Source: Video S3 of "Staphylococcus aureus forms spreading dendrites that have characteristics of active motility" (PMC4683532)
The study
The authors spot S. aureus culture on soft (0.34%) agar motility plates and examine how colonies expand and form dendrites, the finger-like branches that emerge from the central colony. They use microscopy to ask what kind of movement is involved.

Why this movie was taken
It is a time-lapse of one "comet", the authors' name for a phase-bright core of cells (the head) with a trail of cells (the tail) leading back towards the main colony. It was filmed more than 8 h into colony growth. The strain is wild-type Newman, with no fluorescent marker; contrast is from transmitted light only. Single panel, on a light microscope in a heated cabinet at 35 °C, ×100 objective. The methods give one frame per second, sped up so that 32 s of video is 30 min of real time. No clock or scale bar is visible in the frames seen. According to the related figure, the main colony lies just below the bottom left of the field.

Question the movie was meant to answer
At this stage, which parts of the comet and its surroundings move, if any, and how do the core and the tail cells behave over time?

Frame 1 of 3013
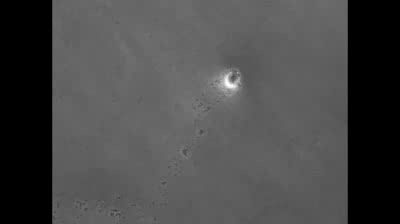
Staphylococcus aureus cells have pushed out from their colony as a comet: a compact core far ahead of a sparse trail of cells leading back toward the main colony. These cocci have no flagella and no known type IV pili motor. In other work, their spreading on soft agar depends on phenol-soluble modulins, Agr-controlled surfactant peptides that lower surface tension and let cells slide as growth pushes them outward. Passive spreading of that kind would normally keep cells in a continuous expanding sheet, so a detached cluster leading a thin trail raises the question of whether the core moves itself, is carried by fluid, or is pushed from behind.

More than 8 h into growth, the core is a dense, phase-bright mound, its strong contrast probably coming from piled cells and the curved film of fluid or slime holding them. Loose cells fan out just behind it, and farther back the tail thins into single cells and small clumps separated by bare agar, with a bend near the colony. Those gaps argue against cells pushing the core along an unbroken chain now. The tail probably records cells shed along the core's earlier path, but one frame cannot show whether anything is still moving.

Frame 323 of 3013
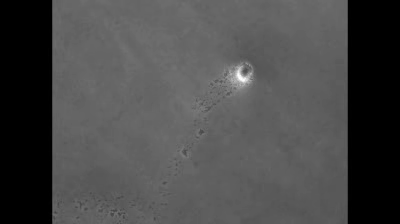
The core is travelling outward as a unit while the tail stays put. It advances by about two-thirds of its own diameter, at a steady pace and away from the colony, keeping its compact form. The clumps along the older tail hold their positions, so neither stage drift nor a general flow across the agar explains the motion. Nor is the tail pushing: its gaps persist while the core moves ahead.

Cells now lie on agar the core's rear has just vacated, extending the trail as two loose margins with scattered cells between. Once left behind, most show little displacement in this interval, which supports the earlier idea that the tail is made of cells shed along the core's path. Probably a cohesive matrix or fluid film holds the core together and slides over surfactant-wetted agar, while cells at its edges stick and drop out. What drives it remains open: force from the core cells, or surface-tension gradients acting locally on the droplet-like mound.

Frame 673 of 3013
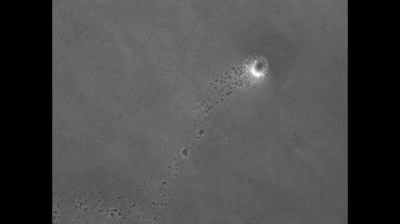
The core keeps gliding outward, advancing by roughly three-quarters of its own diameter in about 5 to 6 min at a fairly even pace, while the older tail clumps stay put. Its path gradually turns, and the newest tail curves along that route. Turning without help from the old tail suggests that the core's direction is set locally, perhaps by uneven wetting of the agar or by unbalanced forces within the core, but the movie cannot separate these.

The core now leaves a fuller band of cells across its track, rather than mainly the two loose margins noted earlier. So shedding is probably not confined to its edges; cells may also stick beneath the mound and emerge as it passes. Division alone is unlikely to fill that band so fast, since S. aureus typically needs at least 20 min per doubling. Some of the newly left cells shift and begin to gather into small clumps up to about two core diameters behind the mound. The tail cells there are thus not yet fixed, probably because a thin layer of fluid or slime still surrounds them. The core's dark centre and its fringe of cells keep their size, so this shedding has not visibly shrunk the head.

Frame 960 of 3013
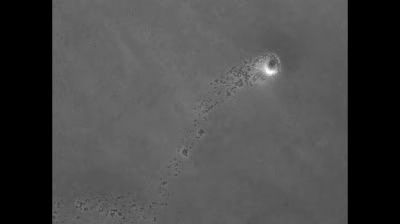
The core keeps gliding at an even pace, covering roughly two-thirds of its own diameter in about 4 to 5 min, the same speed as before. It travels nearly straight on the heading it reached in its turn. The older clumps stay put, so the clear displacement belongs to the core, the cells it carries and those it has only just left.

A thin fringe of cells stays at the leading edge throughout, instead of being overrun by the mound. These cells are therefore moving with the core, probably in a shared film of slime or fluid extending a little beyond the dense pile. At the rear, that association fails gradually: cells fill the vacated ground as a broad, mottled band, and those nearest the core still shift and gather into clumps, with some moving a short way along the core's heading. Farther back they are still. Cells probably first lose their hold on the carried mass, stay mobile for a while in a thinning film, and then stick. Steady core motion fits continuous propulsion or a sustained surface-tension gradient equally well.

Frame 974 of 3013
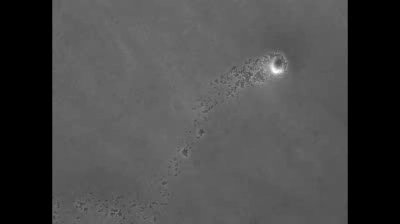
The core has moved on by roughly 40% of its own diameter, still outward and on nearly the same heading. The recording is interrupted here, so this need not be a sudden dash. At the earlier pace the step would take around 2 min, so time was probably lost, and speed cannot be judged from it. The old tail clumps lie exactly where they were, so the field was not repositioned and the core itself has moved.

Separate cells now show on ground that was under the hazy rear of the mound. This supports the earlier idea that cells trapped beneath or behind the pile are left on the agar as the carried film moves off, although a gap cannot show whether they have settled yet. The core keeps its dense, compact form and its leading fringe, so whatever holds it together, probably slime or a fluid film, survives this shedding. The trail lengthens only at its front, and the old gaps farther back remain open.

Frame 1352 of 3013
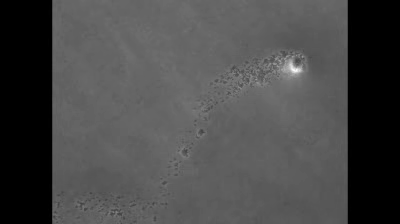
The core keeps travelling outward, covering a little over nine-tenths of its own diameter in about 5 to 6 min at an even pace, perhaps slightly faster than before the recording was interrupted. That supports lost time rather than a dash. It stays compact while the older clumps hold their places. If surfactant drives this, steady motion ever farther from the colony probably needs a supply renewed within the core, since a gradient left by the colony should weaken with distance; self-propulsion remains equally possible.

The core is bending farther along the same curve, while newly resolved cells line mainly the outer flank of the turn. Glare along the inner flank may hide others. The fresh tail is clearly still active: cells and small clumps within about two core diameters behind the mound shift, regroup and creep forward along its path, much more slowly than the core itself. They stay inside the track and none is seen to catch up. Farther back the cells are locked in place. Probably the carried slime or fluid drags them while it is still wet and deep enough, then leaves them stuck. A thin fringe still rides ahead, so shedding continues without the core coming apart.

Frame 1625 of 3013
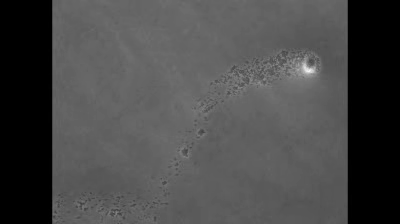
The core keeps gliding away from the colony at an unchanged pace, covering roughly three-quarters of its diameter in about 4 min without pausing or surging. Its heading bends slightly farther the same way, while the older clumps hold their places. So steady, gently curving travel continues with no visible input from the old tail.

Fine, separate cells now fill the inner side of the track where glare lay before. The outer-flank bias reported in the last note was therefore at least partly optical. Shedding appears to occur across most of the core's width, probably as the film thins behind the mound and leaves cells on the agar. Cells up to about two core diameters back are again still shifting slowly in the core's direction, while those beyond are fixed, so the mobile zone follows behind the core as it advances.

A rim of cells still curves around the leading edge at a constant distance from the dense pile. It must be keeping pace with the pile, supporting a shared film or slime that moves as one body, though not showing what drives it.

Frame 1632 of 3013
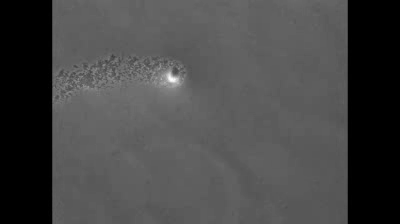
The field has been moved to follow the comet, so the core's jump back across the view is not a reversal. Measured against recognisable clusters in the trail, which largely keep their arrangement, the core has gained nearly two of its own diameters outward. At the earlier pace that would take more than 10 min, so recording time was probably lost again and speed cannot be judged here.

The core's heading has turned farther the same way, by roughly another 10 degrees. Separate cells now occupy the newly crossed ground across nearly the full width of the track, supporting broad shedding from the film rather than loss at the margins alone. Despite this loss, the core keeps its dense mound and leading rim, so the cells and film there still hold together.

The agar ahead shows no visible cells. The core is therefore probably wetting fresh surface as it goes, rather than following an existing trail, though an invisible surfactant layer could already be present.

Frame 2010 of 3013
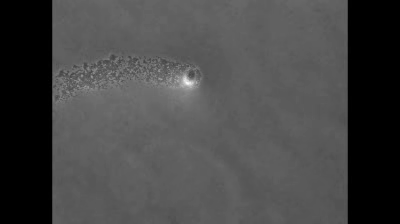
The core keeps gliding outward over cell-free agar, covering about the diameter of its dense pile in 5 to 6 min without a visible pause or surge. This uninterrupted stretch is about as fast as the earlier travel, or a little slower, so the last jump probably did reflect lost time rather than a change in propulsion. The turn has stopped for now: the core holds a nearly straight course on the heading it had reached across the gap.

The cells just behind the mound are still rearranging and creeping along its path, while clusters more than about two core diameters back hold their places. Both states lie within one continuous trail, so a cell's mobility depends on how recently the core passed it.

The head, counted across its leading rim and carried film, keeps the same width as before. It is therefore laying down a dense band of cells without visibly using itself up, which probably requires division within the head to replace what it sheds. The older band is somewhat wider, perhaps because cells there spread sideways before settling. The leading rim still keeps pace with the pile.

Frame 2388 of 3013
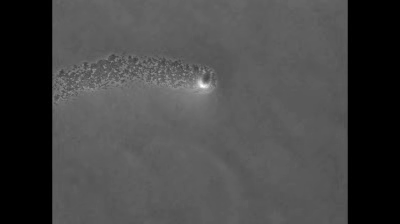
The core keeps gliding outward over bare agar, advancing by about the diameter of its dense pile in 5 to 6 min with no clear pause or surge. It stays on nearly the same straight heading, so steady propulsion does not depend on turning.

The head and the track it leaves keep their width, so shedding and replacement of cells still seem balanced, perhaps by division within the pile.

Recognisable clusters in the older trail hold their arrangement throughout. Cocci free in a deep fluid layer would be scattered by Brownian motion within minutes, so these are probably pinned to the agar by adhesion and a very thin film. Just behind the pile, in contrast, cells still shift and drift forward before they too come to rest, and the leading rim keeps pace with the pile. Mobility thus falls off with distance behind the core, as expected if slime or fluid around the core frees cells and its loss pins them, though the driving force remains unresolved.

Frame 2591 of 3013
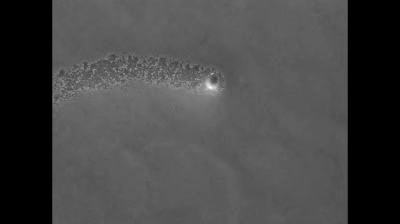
The core keeps its propulsion, gliding about half the diameter of its dense pile in about 3 min with no pause or surge, at a similar or slightly lower pace. Its heading stays close to that of the previous stretch. The leading rim advances by the same amount. Cells just behind the pile still shift forward a little, while recognisable clusters farther back stay fixed, so movement is confined to the core, its carried film and its freshest trail.

The heading now lies roughly 40 degrees off a straight line out from the colony. A push or surfactant gradient set only by the colony should keep the core moving roughly radially, so this favours local steering, perhaps by asymmetry in the core or its wetted margin, though uneven agar could do the same.

Separate cells again appear on the ground just vacated, so shedding continues without the head breaking up.

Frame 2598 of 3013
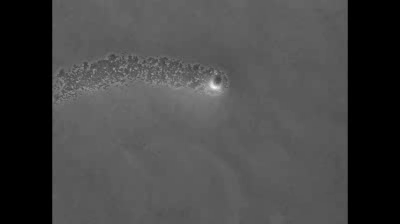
The core is still gliding away, and it has gained roughly a quarter of the dense pile's diameter over just seven frames. At the steady pace seen before, that would take about a minute and a half rather than a few seconds, so the recording was probably interrupted again and this is not evidence of a dash. Recognisable trail clusters keep their positions, so the field was not moved and the displacement belongs to the core. The step points a little closer to the original outward direction than the preceding course, but is too short to prove a change of heading.

The leading rim has advanced by about the same amount, so it remains coupled to the pile across the gap. On the outer flank, a dark clump close behind the pile appears to have stayed put while the pile moved on. Some cells therefore probably stick to the agar at the film's side margin, adding to those left directly behind the mound. The core stays compact despite this loss, and nothing here separates self-propulsion from a local surface-tension gradient.

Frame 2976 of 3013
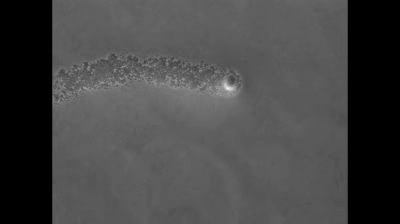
The core ends this stretch still gliding steadily, advancing by a little under the diameter of its dense pile in 5 to 6 min without a pause or surge. That is close to its recent pace, so the last quick step was probably lost time, although it is now roughly a quarter slower than at its fastest. It travels almost straight, on a heading swung about 10 degrees back from the earlier turn, so there is no fixed bias to one side.

Recognisable clusters in the older trail stay fixed. Close behind the pile, cells still shift slowly forward before settling, and none is seen catching up with the head.

The strongly bright part of the core is smaller, but the dark centre and the full width of the head with its rim are not. The fading is therefore more likely a change in focus or mound curvature than a loss of cells. A head that sheds so many cells yet keeps its size is probably replenished by growth; other work also describes comets seeding cells without changing their overall form (PMC5501909).

The movie therefore shows a moving head laying down a tail that is mobile at first and then fixed. Steady travel independent of the old tail fits active movement, but a surfactant-driven droplet carrying its own gradient is not excluded.

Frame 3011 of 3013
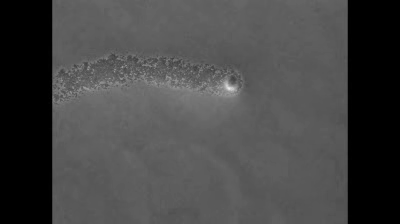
The core is still creeping outward as the recording ends, advancing by roughly a tenth of the dense pile's diameter in about half a minute. That small step is close to what the recent pace predicts, so there is no sign of stopping, though the interval is too short to judge any further turning. The leading rim keeps its place ahead of the pile, and recognisable trail clusters stay fixed.

The dense pile does not visibly shrink over this interval. Any cells shed in so short a step are too few to distinguish.

The comet is therefore still motile at the end. Movement is confined to the core and the cells it carries in slime or fluid, together with the slow settling of cells just behind it shown by the longer stretches before this one; cells left longer on the agar remain immobile. This supports locally generated movement rather than pushing by the tail, but watching the motion alone cannot identify the motor or exclude a self-made surfactant gradient.

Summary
A compact *S. aureus* core leads the comet, gliding over bare agar as one body and leaving its trailing cells behind. Slime or a fluid film probably holds the pile and its leading rim together. Cells dropped from it keep shifting for roughly 10 min, up to about two core diameters behind the core, and then lock in place. At the start, the core lay ahead of a sparse, gapped tail. Over the first 15 min or so it moved about two diameters outward at a steady pace, laying down an increasingly full band of cells. It kept gliding after recording gaps near 15, 25 and 40 min. At the second gap the field was moved to follow it. The file holds about 40 to 50 min of recording, and the lost steps suggest that roughly an hour really passed. The path turned through about 40 degrees, then ran nearly straight and swung back slightly. The core was still moving at the end, roughly a quarter slower than at its fastest. Its brightest part had faded, but the head's width, rim and dark centre had not shrunk.

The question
The movie clearly shows which parts move. The core and its leading rim travel together; cells just behind them drift slowly along the same path, regroup into clumps and stay within the track; everything farther back is fixed. Frames 985 to 1561 show this gradient best: many cells within two core diameters of the core move, and almost none beyond. Frames 1639 to 2527 and 2611 to 2950 repeat it. No tail cell is seen catching up with the core, which stays cohesive, turns gradually and seeds the tail.

How the core moves is only partly answered. The fixed, gapped old tail rules out pushing from the colony through the tail, and steady travel about 40 degrees off the outward line fits locally generated movement. In the authors' companion movie a surfactant wave displaced tail cells more readily than the head, which they take as firmer cohesion there. Other work classes comets as gliding but leaves the mechanism unknown and counts a surfactant gradient among the candidates (PMC5501909). No motor is visible here.

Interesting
The head seeds a dense trail for about an hour without visibly shrinking. Growth inside the head probably replaces what is lost, with moderate confidence. A division reporter comparing head and tail would test this.

Deposition changes along the path: the old tail has isolated clumps, whereas the newer band is nearly continuous. Cells may be sticking more readily, or the oldest stretch may have been laid faster. I am confident of the contrast, less so of its cause. Tracking labelled cells and core speed from the comet's birth, including in adhesin mutants, would help.

The core turned one way, straightened and swung slightly back, and the older trail's bend runs opposite to the main turn if it belongs to the same comet. That argues against fixed handedness and favours local steering, with moderate confidence. Tracking many comets on uniform and patterned agar would test this.

The settled trail's interior looks somewhat fuller in frame 3011 than in frame 1632, while its outline barely changes. Settled cells may be dividing in place, but focus could contribute; my confidence is low. Fixed-focus fluorescence, tracking individual tail cells, would distinguish these.

